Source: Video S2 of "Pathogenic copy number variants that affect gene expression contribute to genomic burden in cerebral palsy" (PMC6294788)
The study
The authors search sequence data from people with cerebral palsy for deleted or duplicated stretches of DNA and compare these with gene expression. One candidate gene, PDCD6IP, is followed up by knocking down its orthologue, pdcd6ip, in zebrafish.

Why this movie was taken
It shows the knock-down condition, to be compared with a companion movie of control morpholino. Tübingen-strain embryos were injected at the one-cell stage with AUGMO, a morpholino that blocks translation of pdcd6ip. The paper scores larvae at 4 days post fertilisation; the age and dose (62.5, 125 or 250 µM were used) for this movie are not stated. Single greyscale transmitted-light view, no fluorescent marker. Background marks are shifted between first and last frames, so the dish or camera moved. No clock or scale bar; frame timing, and whether the larva was touched, are not stated.

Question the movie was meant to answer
How does a larva with pdcd6ip knocked down move, and does its swimming differ from that of a control larva?

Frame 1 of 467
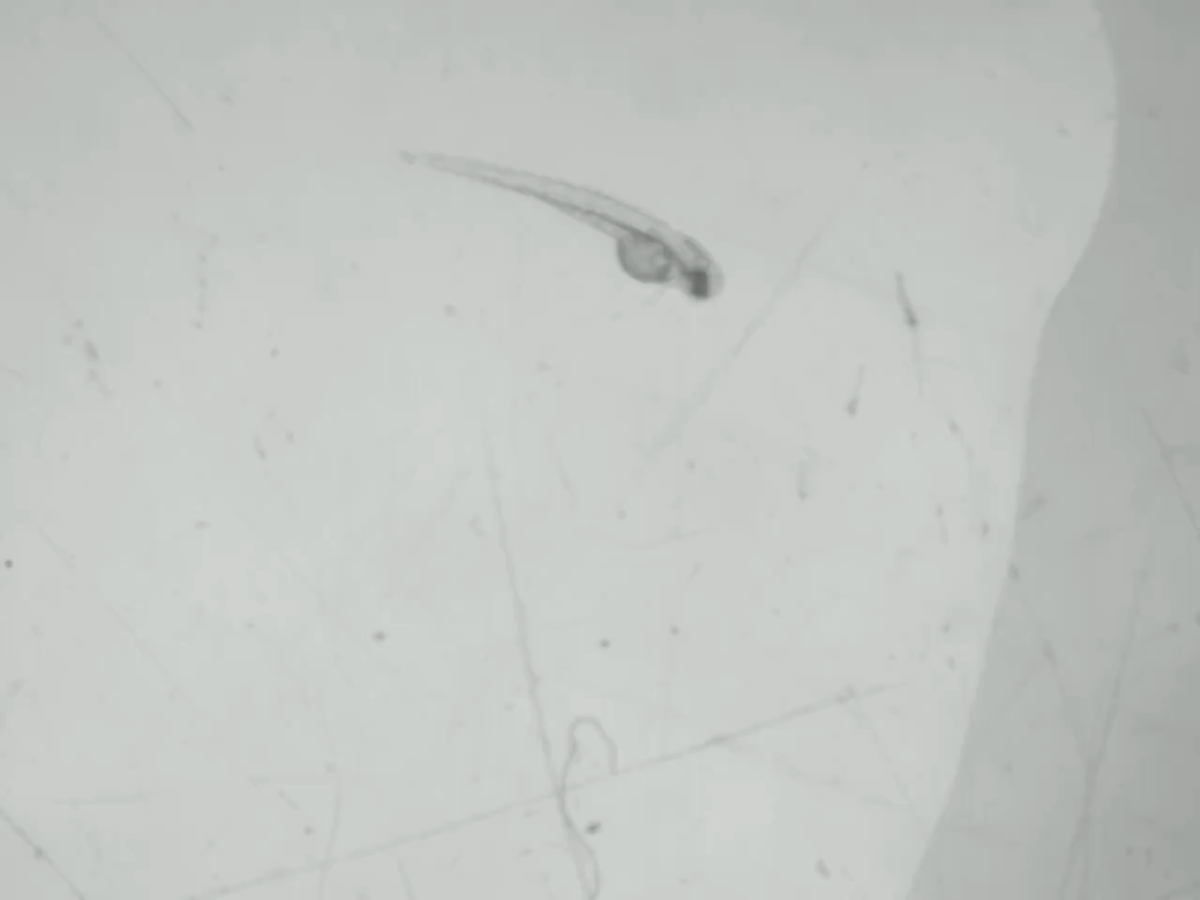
This is a single zebrafish larva in which a morpholino limits production of Pdcd6ip (ALIX). In other cells, this adaptor works with the ESCRT machinery in endosomal sorting, membrane repair and the final cut of cell division. Normally, a larva swims when hindbrain neurons drive spinal circuits whose motor neurons excite the left and right myotomes in alternation. The muscle bends the trunk around the stiff notochord, and the bends travel tailward and push against the water. The movie probes the output of that whole chain, so a defect in brain, spinal cord, nerve, muscle or body shape could alter swimming.

For now the larva is lying on its side, with one pigmented eye in profile and the yolk bulging from the belly behind it. A larva with working balance and an inflated swim bladder usually holds itself back-up; no inflated bladder is evident here, but one may not be resolved, and younger larvae also rest on their sides. The trunk bows gently toward the belly, and the yolk is still rounded and sizeable, which could reflect developmental delay, morpholino toxicity or simply a young age. One frame cannot separate fixed curvature from active muscle bending, nor rest from paralysis.

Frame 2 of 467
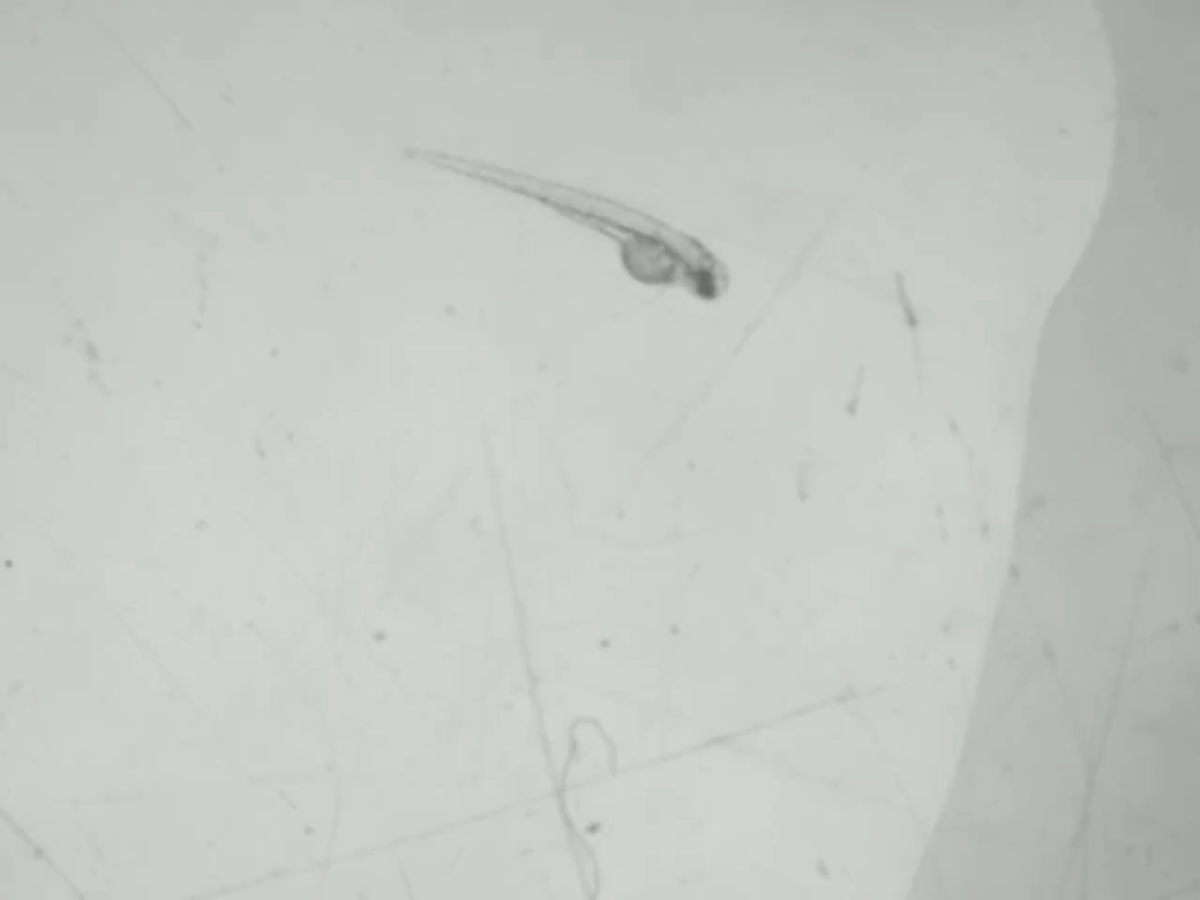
The larva has shifted a small distance headward, by roughly 2% of its body length, while the dish marks stay put, so the animal itself moved and not the camera or dish. Head, yolk and trunk travel together, and the tail, which drooped slightly toward the belly at its end, now lies straighter. That could be the tail of a weak stroke followed by a glide, in which trunk muscle relaxes and the elastic notochord straightens the body. Passive drift in moving water, with a slight roll, would look much the same, so this does not yet prove muscle activity.

The side-lying posture persists, and it matters for the reading: swimming bends are left-right, so in this pose they would point largely toward or away from the viewer and be hard to see. The gentle bow of the front trunk stays, which leans toward body shape over a passing contraction, though two frames are few.

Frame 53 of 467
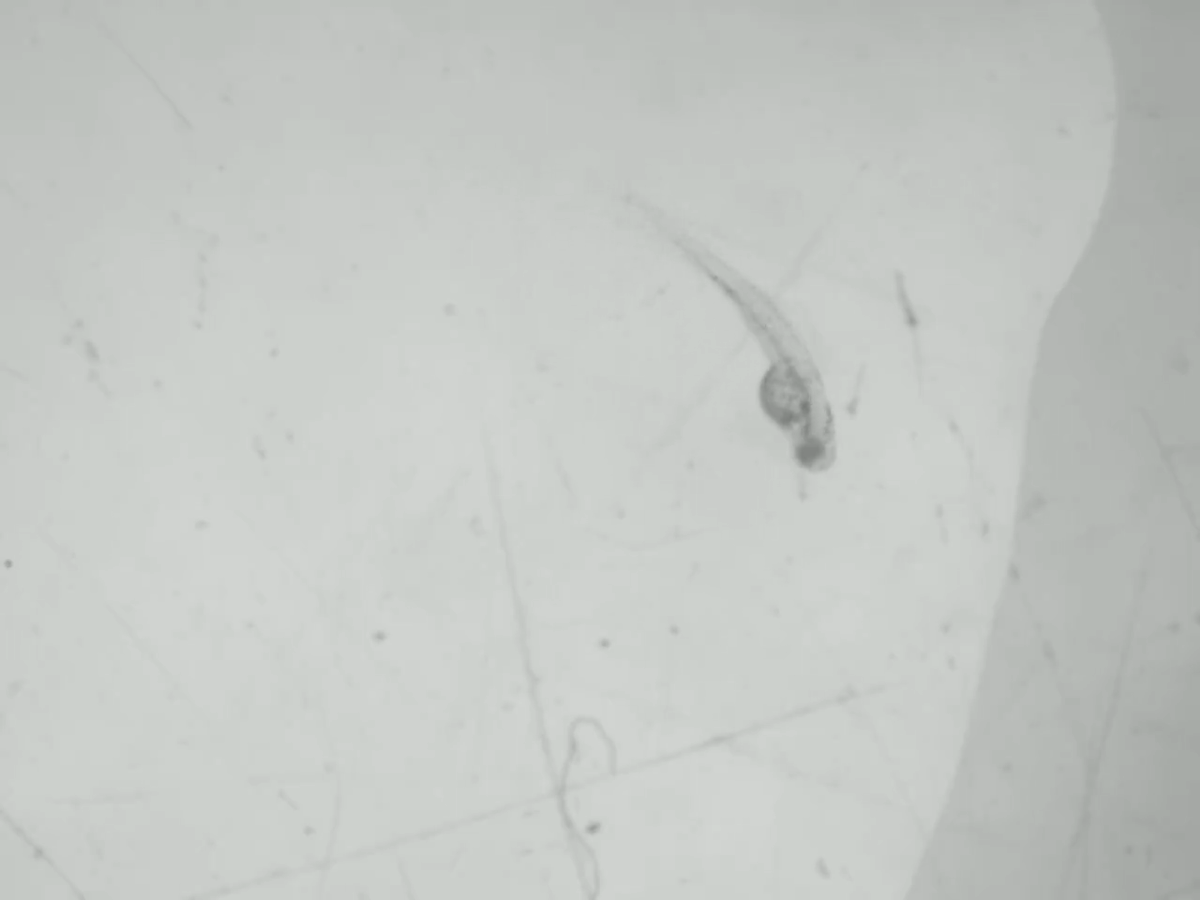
The larva is swimming under its own power, so the chain from spinal circuit to muscle works at least in part despite the knock-down. It advances headward by roughly half a body length and turns about 30° toward its belly, covering most of the distance early and almost stopping by the end, while the dish stays still. Passive drift, left open earlier, is now unlikely: the tail curls bellyward and blurs, straightens into sharp view, then curls and blurs again. Repeated trunk contraction with recoil fits this best; the blur and slight shortening suggest left-right strokes aimed partly toward or away from the viewer.

The animal never rights itself. The front trunk stays bowed even when the tail is straight, so some curvature is probably fixed, and a ventrally bent body would steer thrust into a bellyward arc. Poor balance control or asymmetric muscle drive could do the same. Without frame timing or the control, weakness cannot be judged.

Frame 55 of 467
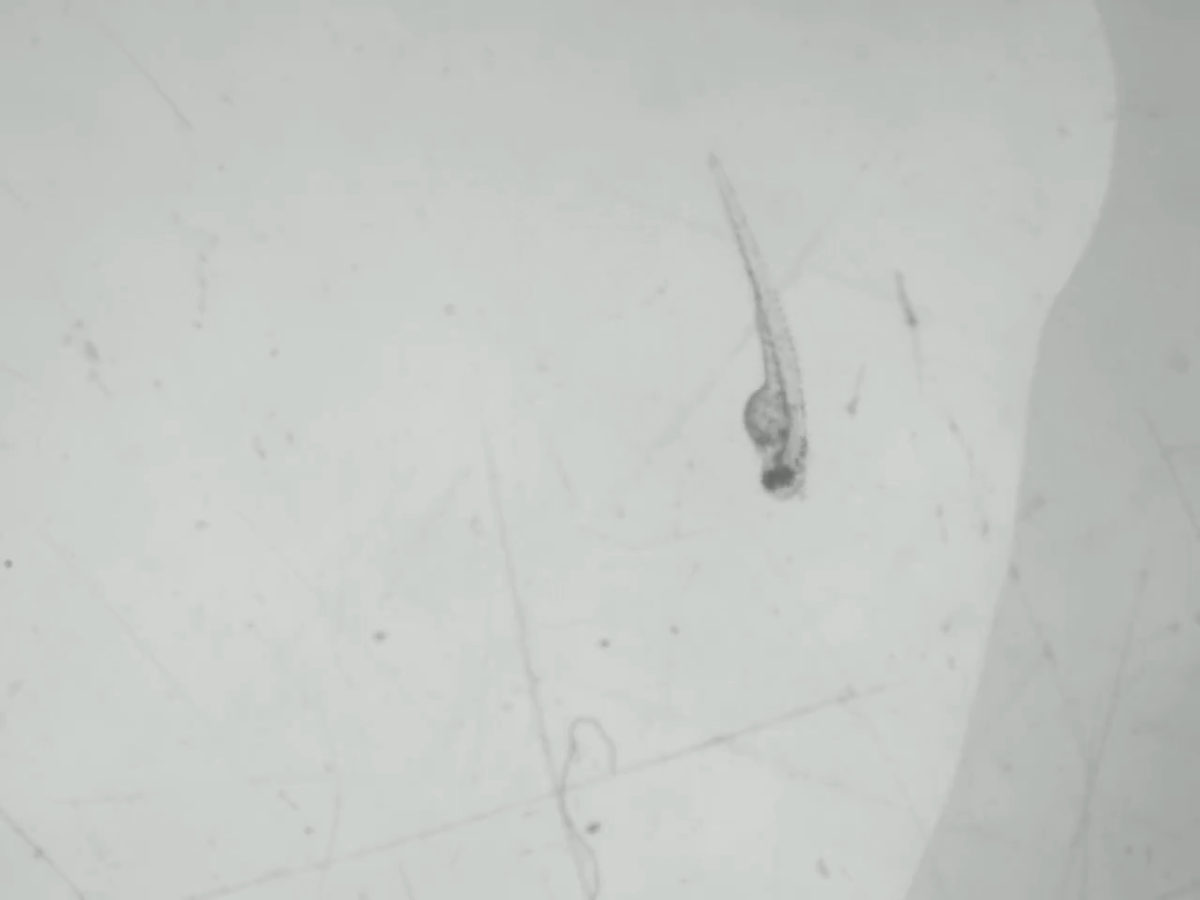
The larva makes one sudden, vigorous body bend and recovers at once, so its trunk muscle can be recruited quickly and strongly despite the knock-down. Head, yolk and trunk blur together as the front of the body swings bellyward into a deep curve; the animal then reappears sharp and extended. It has turned about 25° further toward its belly, but its yolk has moved only about a tenth of a body length. The effort therefore mostly reorients the body, with little sustained thrust. This could be a routine turn or a startle-like bend driven by hindbrain reticulospinal neurons; blur may hide several strokes, and no stimulus is visible.

The trunk now lies straighter than before, so I overstated fixed curvature: part of that bow was probably active bending or body roll. A brief roll may also have helped bring left-right bending into view, but the larva ends on its side again, still without upright balance.

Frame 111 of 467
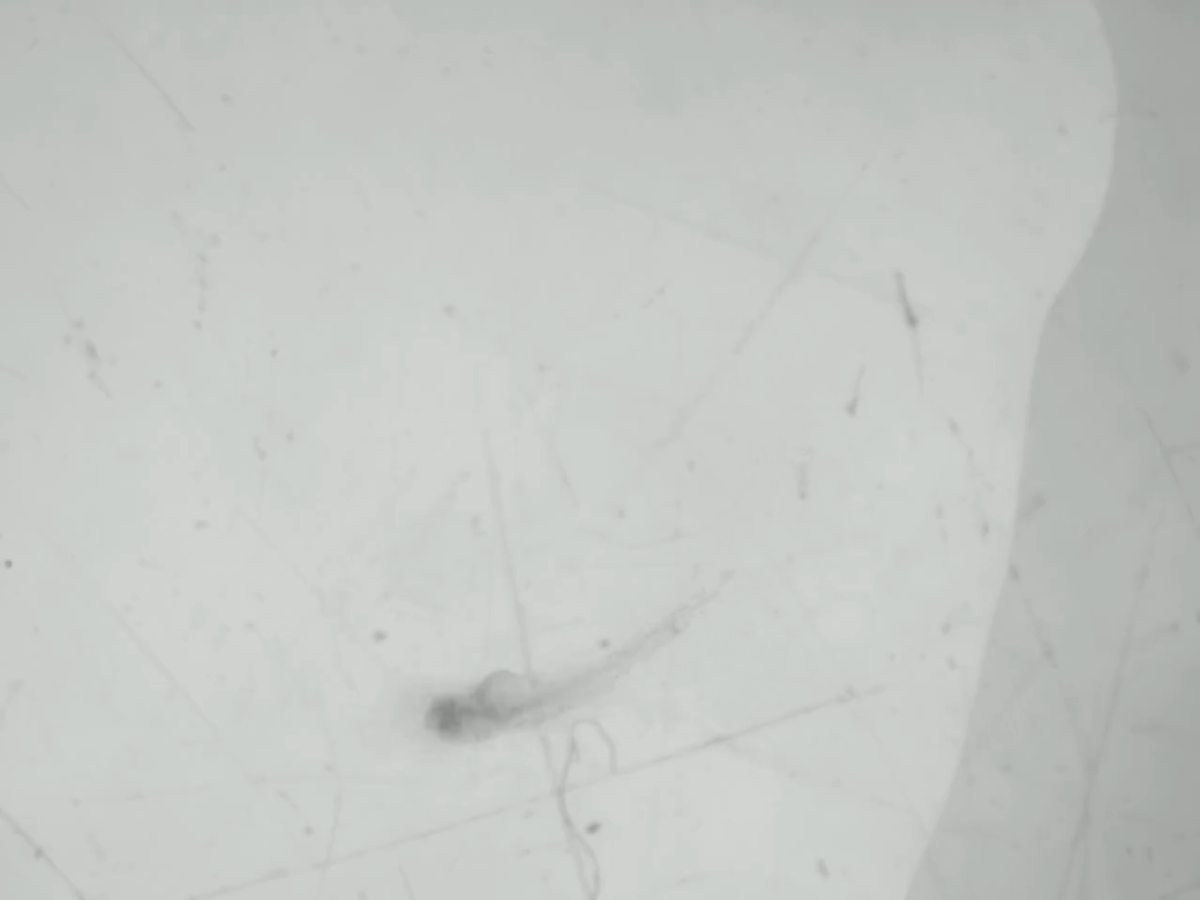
The larva keeps swimming in separate efforts, so its spinal circuits can restart after a pause and still turn muscle force into travel. It barely moves at first, then advances about half a body length in shrinking steps and nearly stalls. A second effort then swings it about 60° toward its belly and carries it 0.4 of a body length within three frames. Unlike the previous bend, this one gives both turning and thrust. After a rest, weak tail strokes add another fifth of a body length with no turn. At the end the head and trunk smear while the dish marks stay sharp, so another stroke is probably under way.

The fast turn also rolls the larva: both eyes show afterwards while the yolk still bulges to one side, so it is now partly rolled, neither upright nor fully on its side. Each clear turn so far has been bellyward, which looks more like a standing bias than random steering. The front trunk was bowed again before the turn even when sharp, so some fixed curvature remains plausible, helped by drag from the bulging yolk. In other zebrafish, loss of the gravity-sensing utricle makes fish circle, roll and fail to balance upright (PMC10151581). Pauses alone do not show weakness, since healthy older larvae also swim in bouts.

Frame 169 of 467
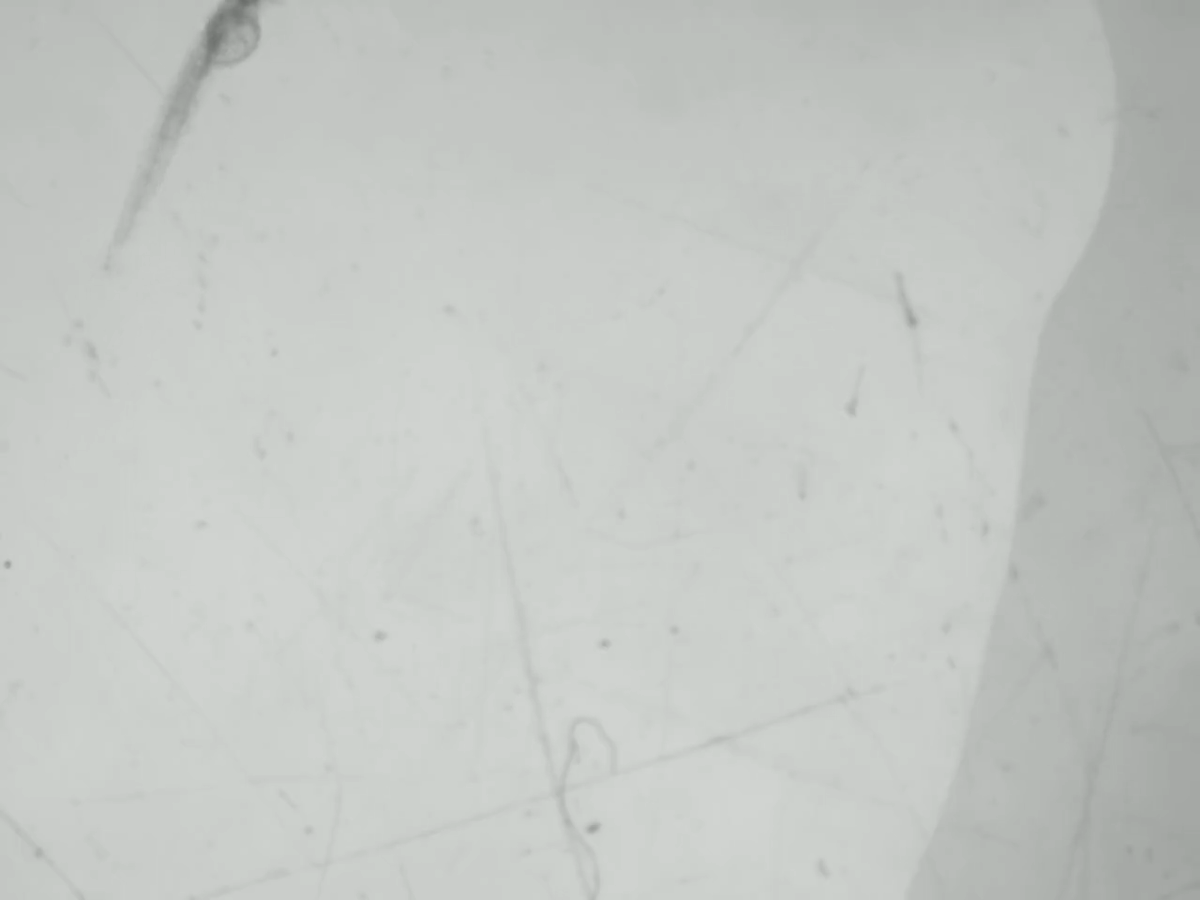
The larva now travels much farther, so its spinal circuits and trunk muscle can chain several strong efforts together despite the knock-down. It covers nearly three body lengths in uneven surges: a run with a turn of about 40°, a series of small pushes, a fast turn of about 80° that carries it 0.8 of a body length in two or three frames, a near stall, and two further advances, the first with a turn of about 20°, that bring its head to the edge of view.

It also rolls further. Around the 80° turn both eyes come into view side by side and the yolk bulges on both sides of the midline, and this pose lasts some 15 frames. Whether its back or belly faces the viewer is unclear. In this pose left-right strokes lie in view, and the tail smears into a broad fan while the head stays better defined, as expected of tail beating.

All these turns still go the same way, toward the side where the yolk bulged. Since one of them ended with the yolk nearly central, left-right bending probably helped to steer it, and not just a belly-bent body. By the end the yolk again bulges to one side, so the roll was not held, probably reflecting unstable balance. The trunk is nearly straight in this profile, which weakens fixed curvature as the cause of the continuing turns.

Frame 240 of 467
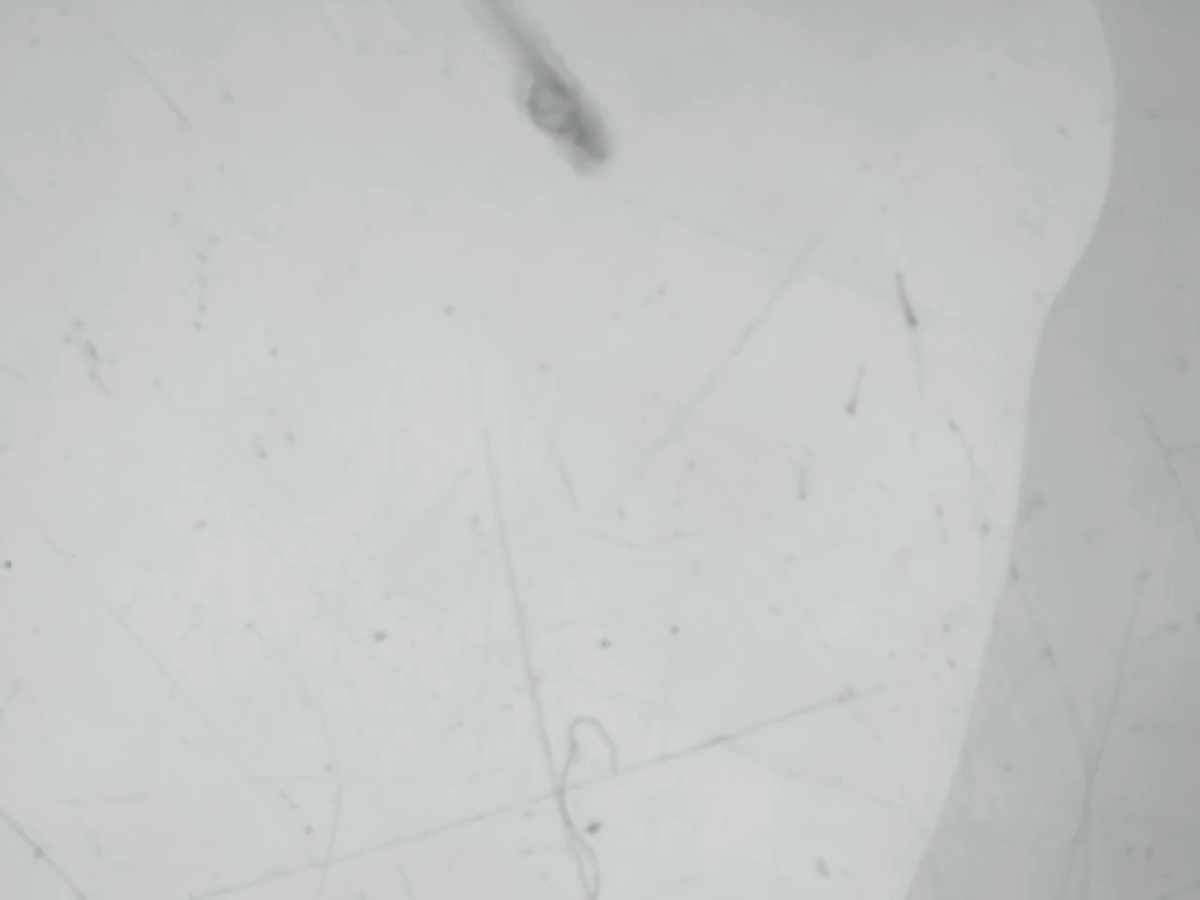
The larva leaves the field and comes back under its own power, so its spinal circuits and muscle go on restarting swimming despite the knock-down. It first creeps: the trunk comes into sharp view, with its dark pigment rows resolved, and advances about a fifth of a body length, angling slightly away from the yolk. One abrupt stroke then swings the part still in view by about 30° the other way, toward the yolk. The larva rests again for roughly ten frames, then is gone within a single frame. After about 18 frames out of view its head leads it back, first in small pushes and then in one fast burst, roughly half a body length in all. Its head and trunk are smeared while the dish marks stay sharp, so muscle is probably still driving strong bends.

It returns a little under a body length from where it left, with its heading changed by about 120°. A continued bellyward turn would fit, since the yolk bulges on the same side of the body as before, but most of the turn happened out of sight. Several strokes, a roll or contact with the dish wall could also have redirected it, so this is only weak support for a standing turning bias. Upright balance is still not evident.

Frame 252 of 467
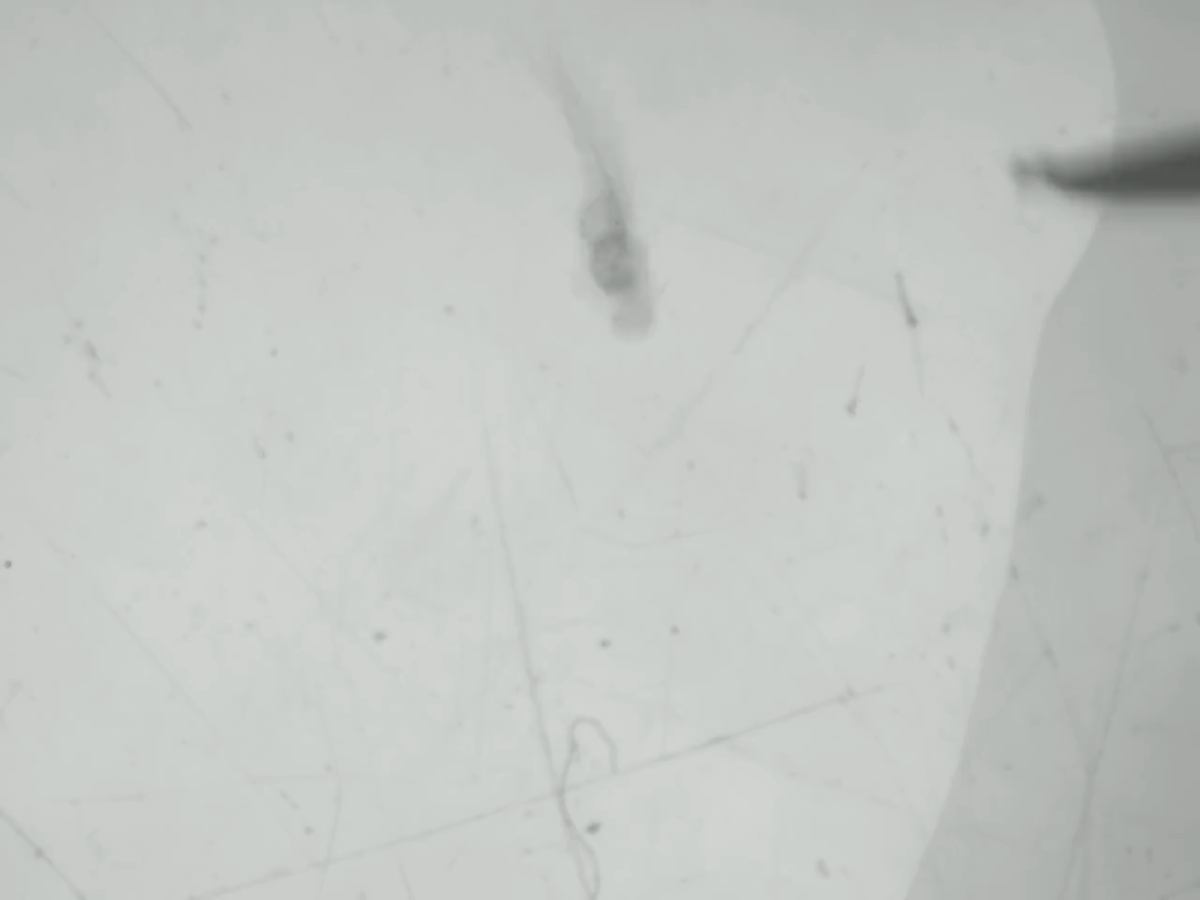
The larva again advances in short pushes with pauses between, so spinal drive and muscle give brief thrust that soon fades. It stalls, moves forward by roughly a fifth of a body length, holds still long enough for its trunk to come into sharp view, then starts another push of similar size. Its heading shifts about 15-20° toward the yolk, modestly supporting the bellyward bias, and the yolk's one-sided bulge shows it has not held an upright posture.

A dark, pointed tool now comes into view off the larva's flank, on the side away from the yolk, probably for a touch test. The newest push begins while the tip is still about a body length away, so no contact is seen. The push may be spontaneous, or the moving tip may have alerted the larva through vision or through lateral-line hair cells sensing water flow. Earlier efforts could also have been prompted by a tool outside the view, so I cannot call them spontaneous.

